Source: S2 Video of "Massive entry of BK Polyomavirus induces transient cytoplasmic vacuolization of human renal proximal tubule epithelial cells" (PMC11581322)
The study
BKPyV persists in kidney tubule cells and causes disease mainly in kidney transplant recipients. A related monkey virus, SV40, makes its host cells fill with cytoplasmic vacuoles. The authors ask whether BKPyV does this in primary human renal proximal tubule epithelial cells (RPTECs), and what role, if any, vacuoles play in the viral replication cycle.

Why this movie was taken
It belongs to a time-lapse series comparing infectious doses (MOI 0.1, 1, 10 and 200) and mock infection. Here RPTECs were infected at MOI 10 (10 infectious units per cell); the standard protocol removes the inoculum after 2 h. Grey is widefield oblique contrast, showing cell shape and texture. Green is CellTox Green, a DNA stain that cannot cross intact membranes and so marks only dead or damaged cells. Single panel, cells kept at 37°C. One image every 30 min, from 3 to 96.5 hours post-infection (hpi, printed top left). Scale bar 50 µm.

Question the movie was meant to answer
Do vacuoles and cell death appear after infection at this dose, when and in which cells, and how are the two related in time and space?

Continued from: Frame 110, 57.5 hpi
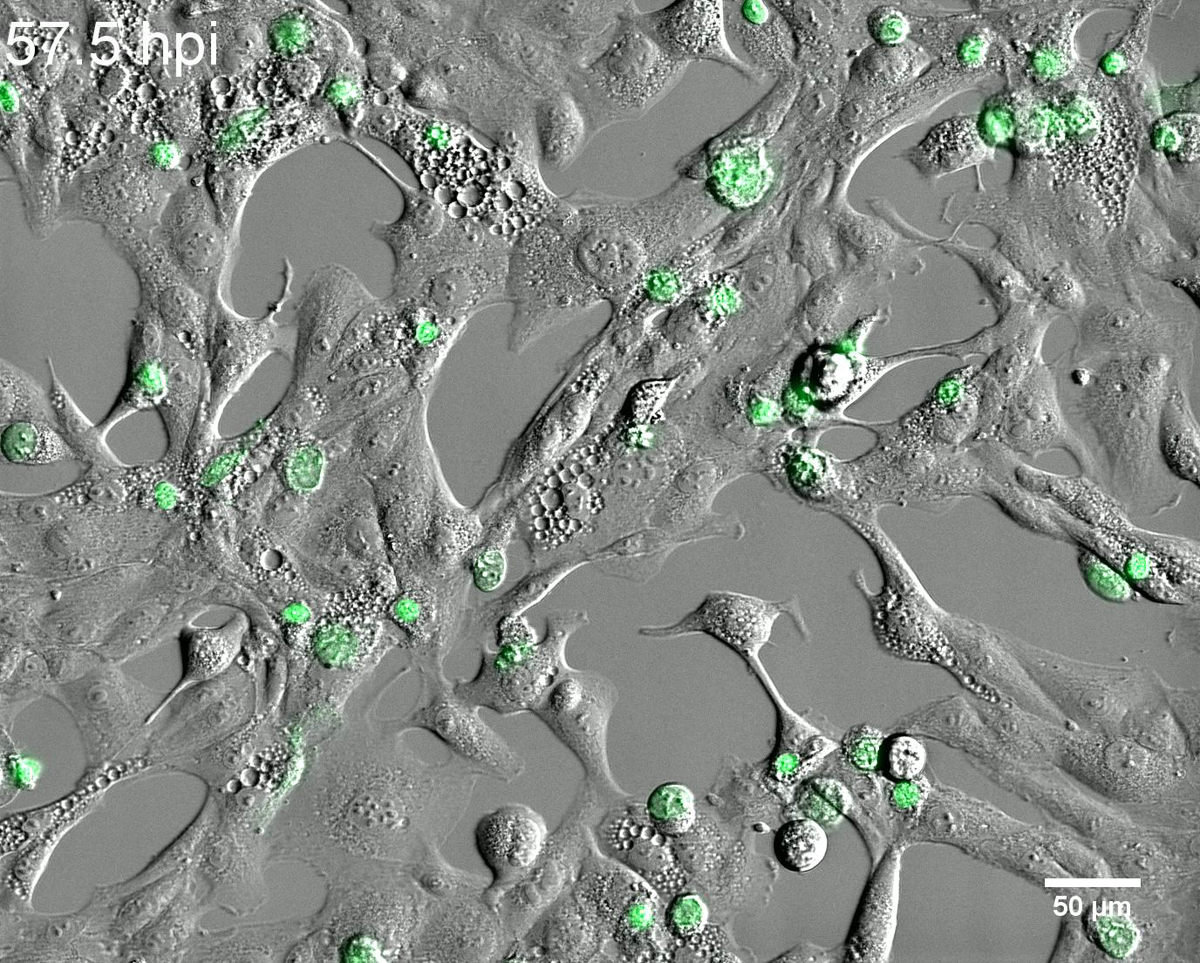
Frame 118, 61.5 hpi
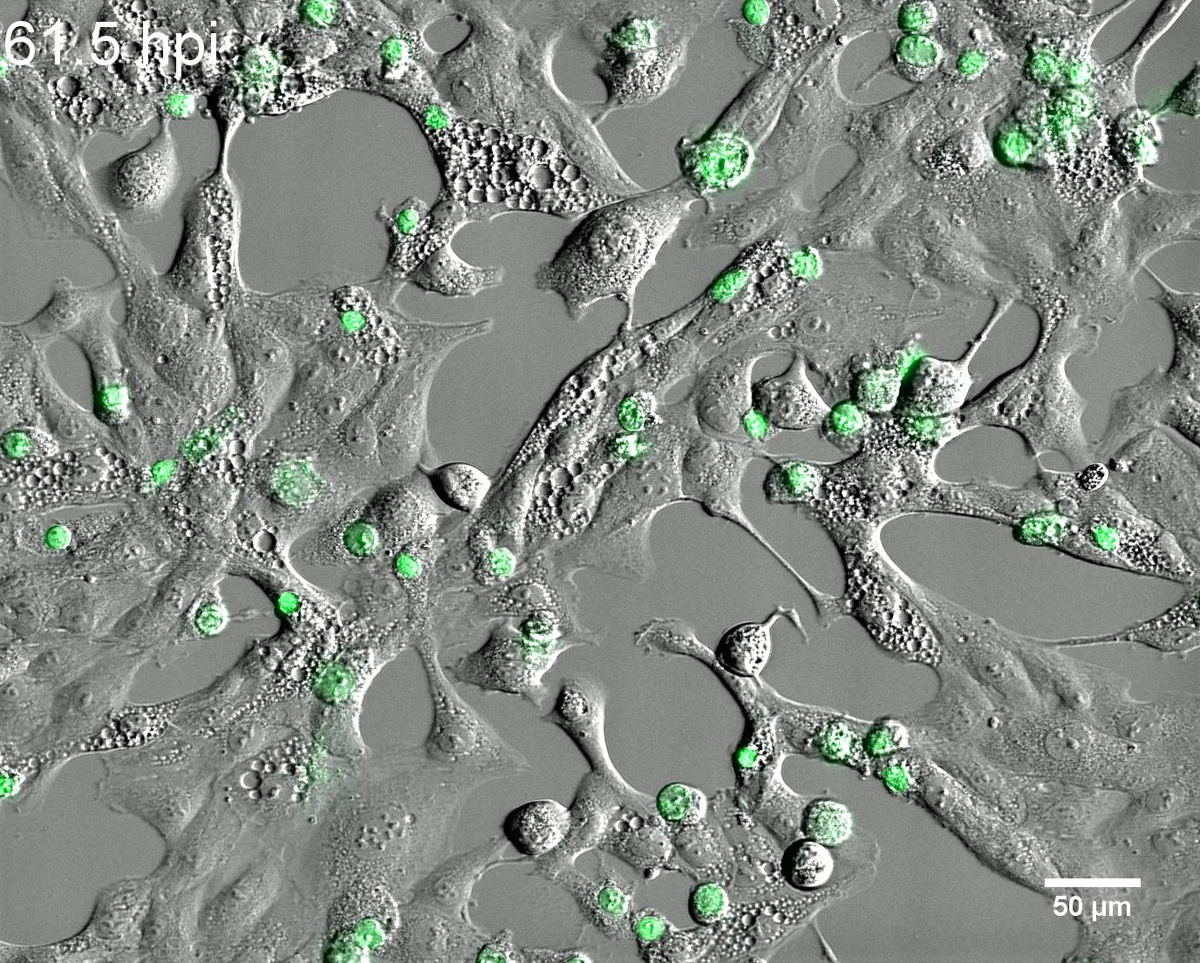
Vacuolation is now recruiting more living cytoplasm in the right-centre death focus, strengthening the order seen earlier. A cell with corpses at both ends was only finely granular over most of its area at 57.5 hpi; coarse vacuoles appear beside one corpse by 58.0–59.0 hpi and spread through much of the cytoplasm by 61.5 hpi, with no obvious dye-positive nucleus of its own. A spindle cell flanked by two other corpses foams similarly. This fits exposure to locally released virus, but both cells may also be late in their own infection.

Death continues by rounding, with very different lags. The right-of-centre cell that had rounded by 52.5 hpi became permeable only at 59.0 hpi, over six hours later. A smaller, granular cell in the central band shrank to a sphere by 59.0 hpi and was dye-positive by 60.5 hpi, and a fourth of the five lower-right round cells has ruptured. Visible corpses are now in the mid to upper fifties. Rounding isn't always terminal, though: one dye-negative cell balled up by 60.0 hpi and then extended a process, tempering my earlier reading.

The large foamy upper-left cell reshapes yet still excludes dye, so vacuolation is compatible with hours of survival. Retraction keeps enlarging several gaps.

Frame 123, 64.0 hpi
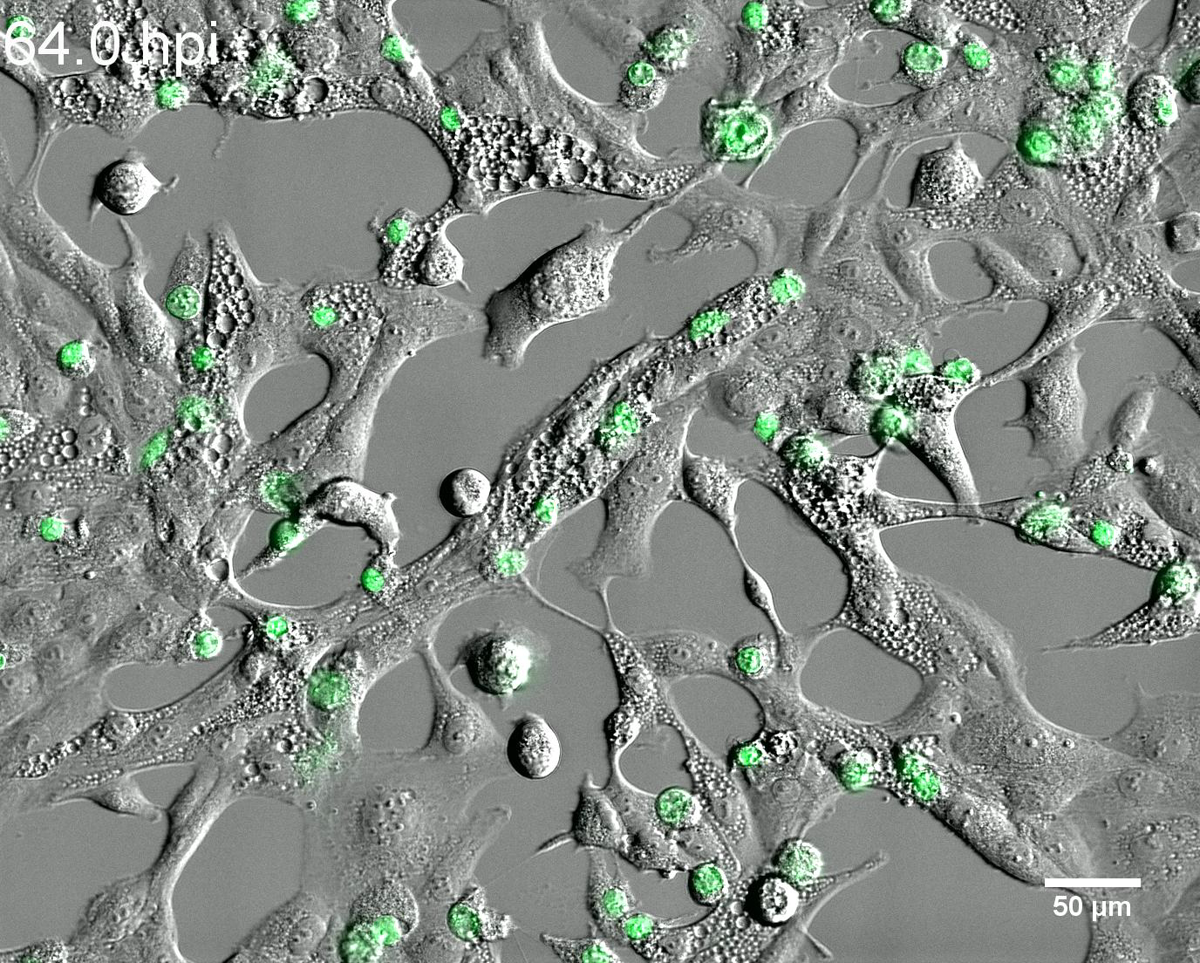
The survivors' adhesion is failing faster than their membranes: many infected cells detach while still excluding dye. At left centre, a granular cell pulled off the sheet, balled up by 63.0 hpi and now arches, dye-negative, across the gap it left; its neighbour has stayed round and sealed since 62.0 hpi. In the upper-left patch, a stretched foamy cell lost its bridge across the gap and recoiled, vacuoles intact. Loss of anchorage could itself favour death, but the frames don't test that.

Rounding leads both ways. A round cell below centre that still bore a process at 61.5 hpi took up dye by 62.5 hpi, whereas a swollen one in the right-centre focus re-spread by 64.0 hpi, with vacuoles beside its corpses.

Vacuoles also remodel: those around the small upper-left corpse went from coarse to finer and more uniform, perhaps by shrinkage or redistribution. A vesiculated cell left of centre kept crawling, so it remains mechanically active. Visible corpses now number roughly 60, only a modest rise.

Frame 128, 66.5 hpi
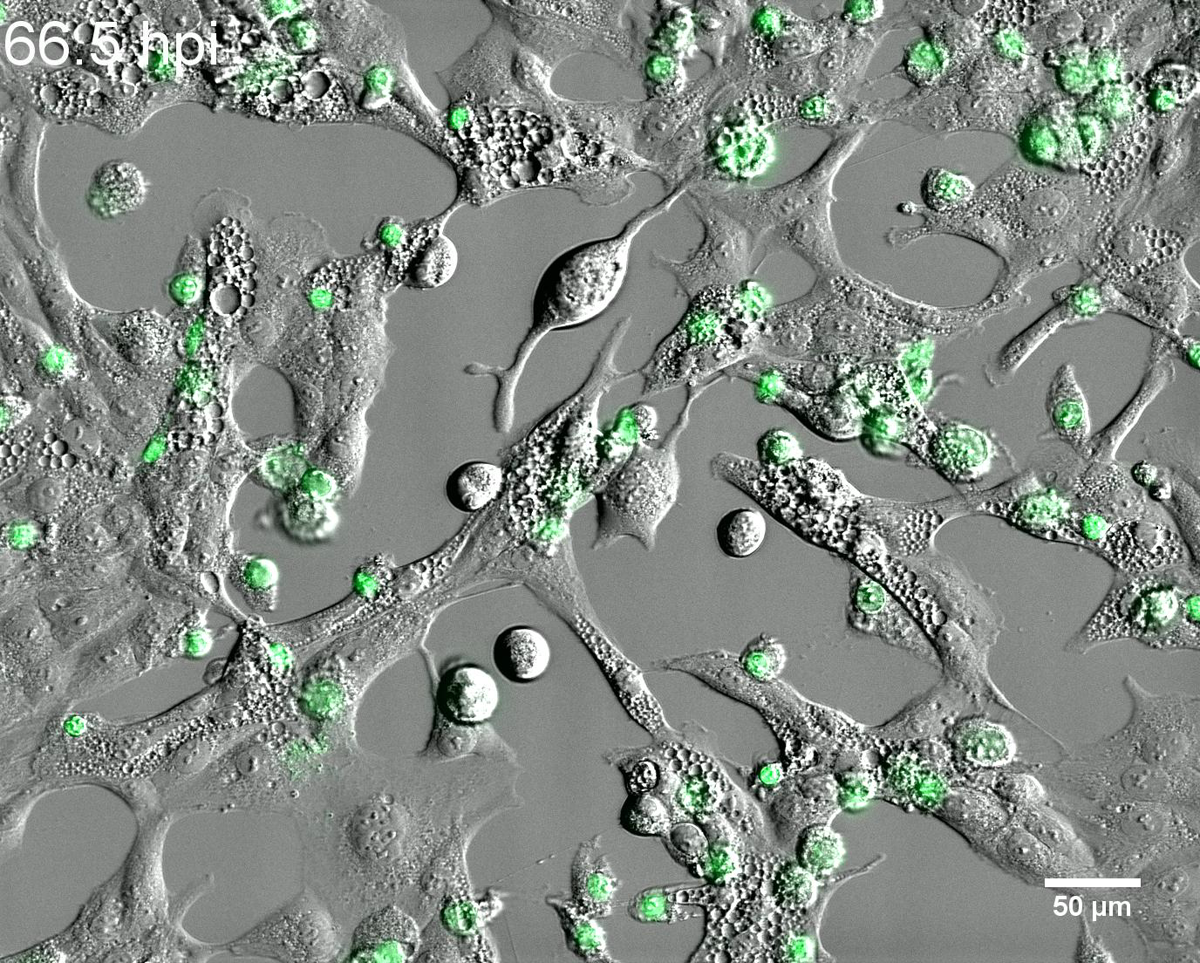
Detachment is now visibly leading to rupture. The arching cell at left centre balled up by 64.5 hpi and became CellTox-positive around 66.0 hpi; the isolated round cell at upper left blebbed at 64.5 hpi, then lost contrast and shows only faint dye. Blebbing suggests cortical failure, possibly apoptosis, but doesn't identify the pathway. Lag varies, however: the round cell beside the central foamy band has stayed sealed since 62.0 hpi, and a cell right of centre retracted its tether, rounding up by 66.0 hpi without dye.

In the right-centre focus, the vacuolated cell that had re-spread probably ruptured by 64.5 hpi, so re-spreading bought little time. Its coarsely foamy neighbour lost an anchorage yet still appears sealed. Near the lower edge, vesicles around several corpses have coarsened and spread, extending the local association, though overlap obscures which cells carry them. The central foamy band is tearing apart as its cells contract. Visible corpses now number about 70–75, mostly added by rounding cells rather than the foamiest ones.

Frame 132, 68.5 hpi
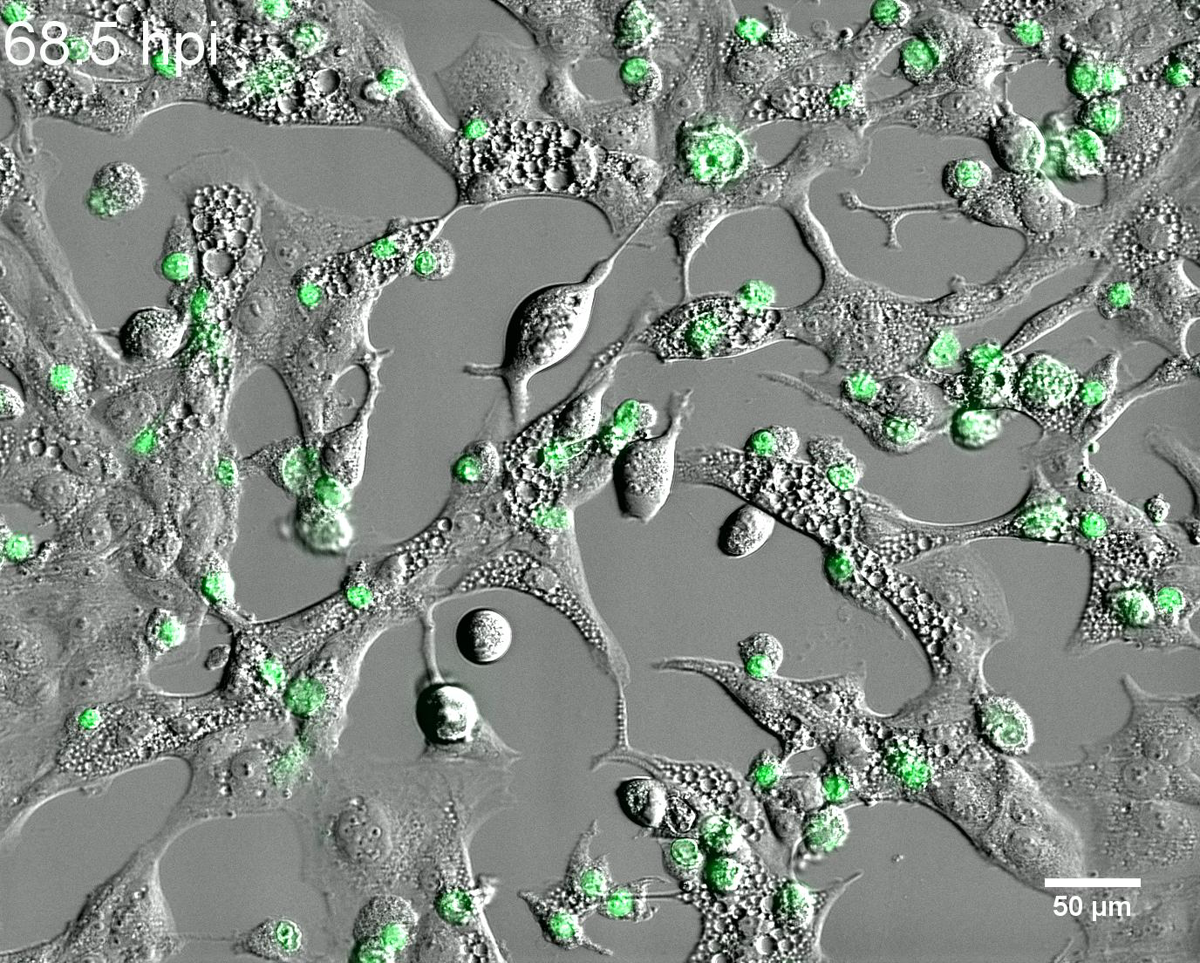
The infected cells' hold on one another is still failing, and rupture is following for some of them. The round cell beside the central foamy band, sealed since 62.0 hpi, became CellTox-positive at 67.0 hpi, about five hours after rounding; a second rounded cell, hanging on a foamy strand at upper left of centre, failed in the same half hour. Rounding isn't obligatory first: in the right-centre focus, a still-spread, tailed cell showed a dye-filled oval nucleus at 67.5 hpi, which then condensed. Replacements are rounding at left and upper right, so far dye-negative.

Vacuolation advances in intact cells too. A broad cell beside the right-centre corpse cluster turns from fine to coarser granularity, and vesicles line an arched cell below the central band as its anchorage thins to a thread. Both fit local exposure or late infection. Above, a foamy cell contracts into a spindle while carrying a dye patch; that movement favours an overlying corpse, though its own nucleus can't be excluded. The largest foamy cells mostly remain sealed.

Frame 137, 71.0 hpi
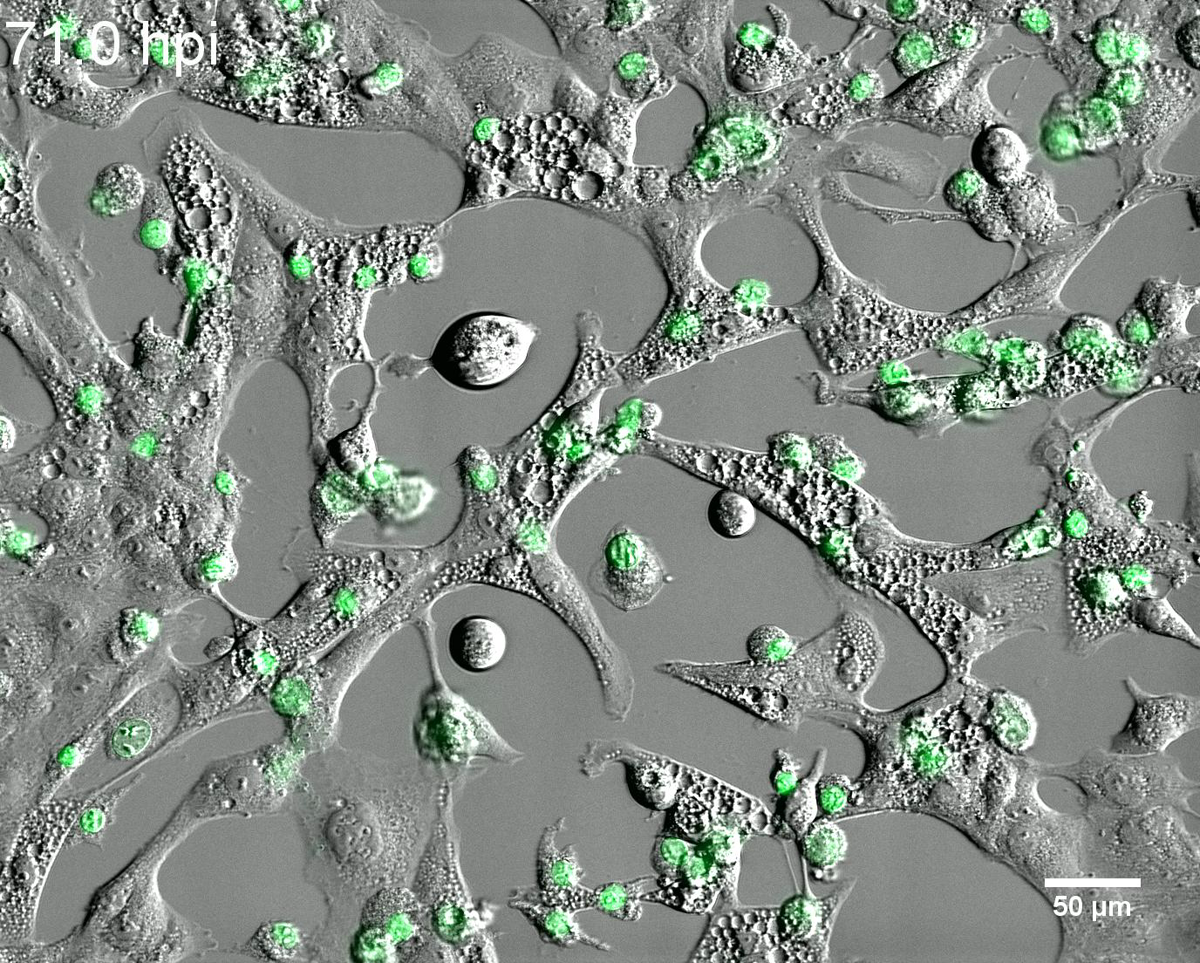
Lost anchorage is again preceding rupture, with a short and variable lag. Right of the central band, an infected cell hung from a thinning tether by 69.5 hpi, became CellTox-positive at 70.5 hpi and then came free. The tethered round cell below the band blebbed at 69.5 hpi and was clearly permeable by 70.0 hpi. By contrast, the spindle in the central gap lost its upper tether and recoiled but stays sealed, as do two free-floating round cells. The left-hand cell rounding at 68.5 hpi is still compact and dye-negative, but from about 70.0 hpi it has been settling back against the sheet, so it isn't clearly committed to death.

At lower left, a still-flat cell now has a large dye-filled nucleus with a bright rim and internal strands. Viral DNA replication may have displaced its chromatin, though dying alone could redistribute it.

Vacuoles have coarsened across the broad intact cell beside the right-centre corpses, extending the local association. The arched cell below the central band lost its anchor thread by 69.0 hpi and shortened into a blunt, vesicle-containing tail, so vacuolated cells can still contract.

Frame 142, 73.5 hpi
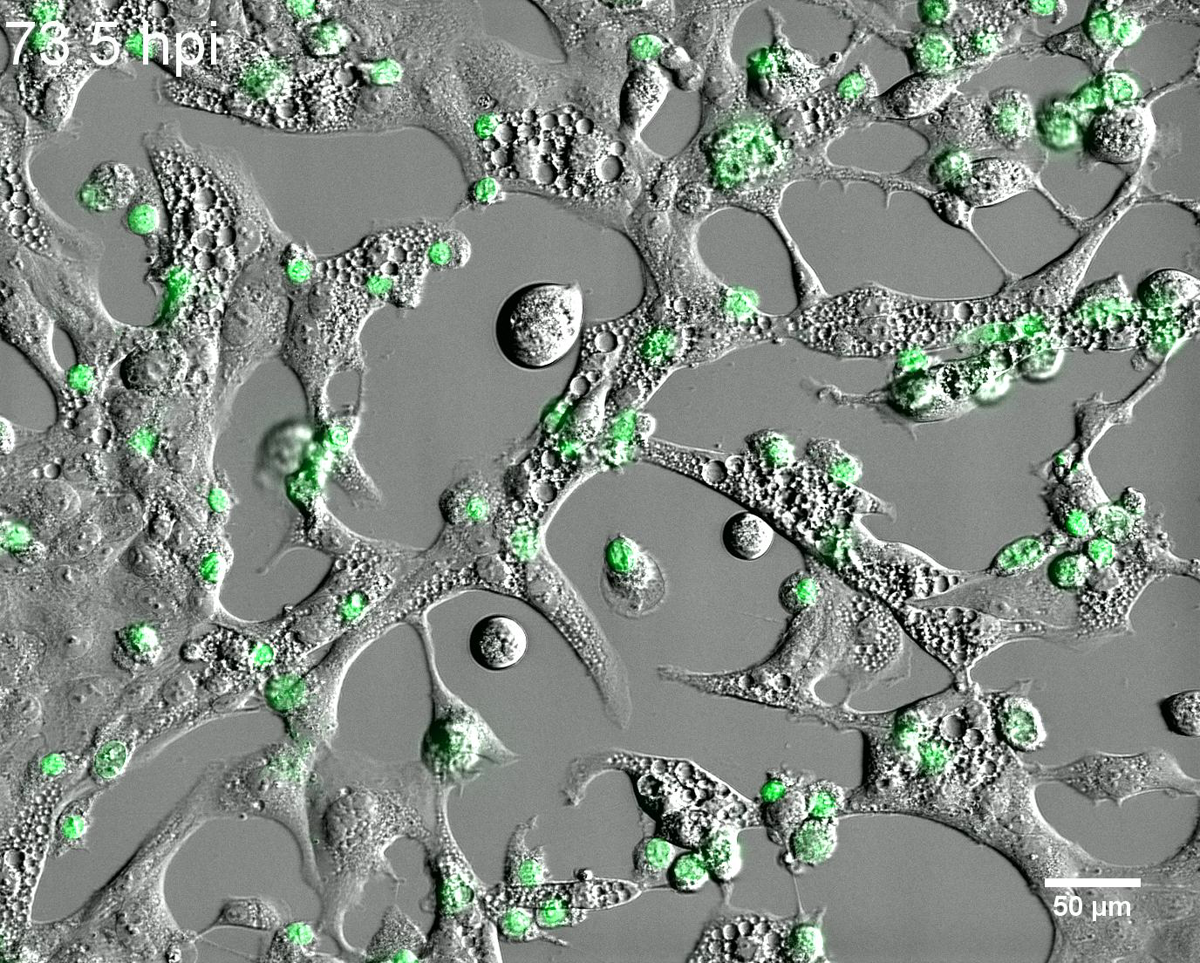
The vacuolated cells still bear load and contract, so vacuolation isn't shutting down their mechanics even as anchorage fails. In the central gap, the large granular cell drew in its remaining tether by 72.5 hpi and stayed CellTox-negative, like the two free round cells: detachment can precede rupture by hours, or may not lead to it. Right of centre, the isolated vesiculated cell rejoined the foamy band with its adhering corpse, so contact can re-form and corpses ride passively on living cells.

Along the upper part of the central band, vacuoles about 10 µm wide now lie beside corpses where vesicles were mostly small at 71.0 hpi; lower in the band, one or two of that size were already present. Swelling, fusion or movement along the band could all produce this. At upper right, a foamy cell stretches into a spindle as its upper connection thins to a thread.

The lower-left dye-filled nucleus has lost about a sixth of its area since 71.0 hpi, so it began to shrink only after permeability. That doesn't settle whether viral replication arranged its chromatin. Corpse numbers changed little.

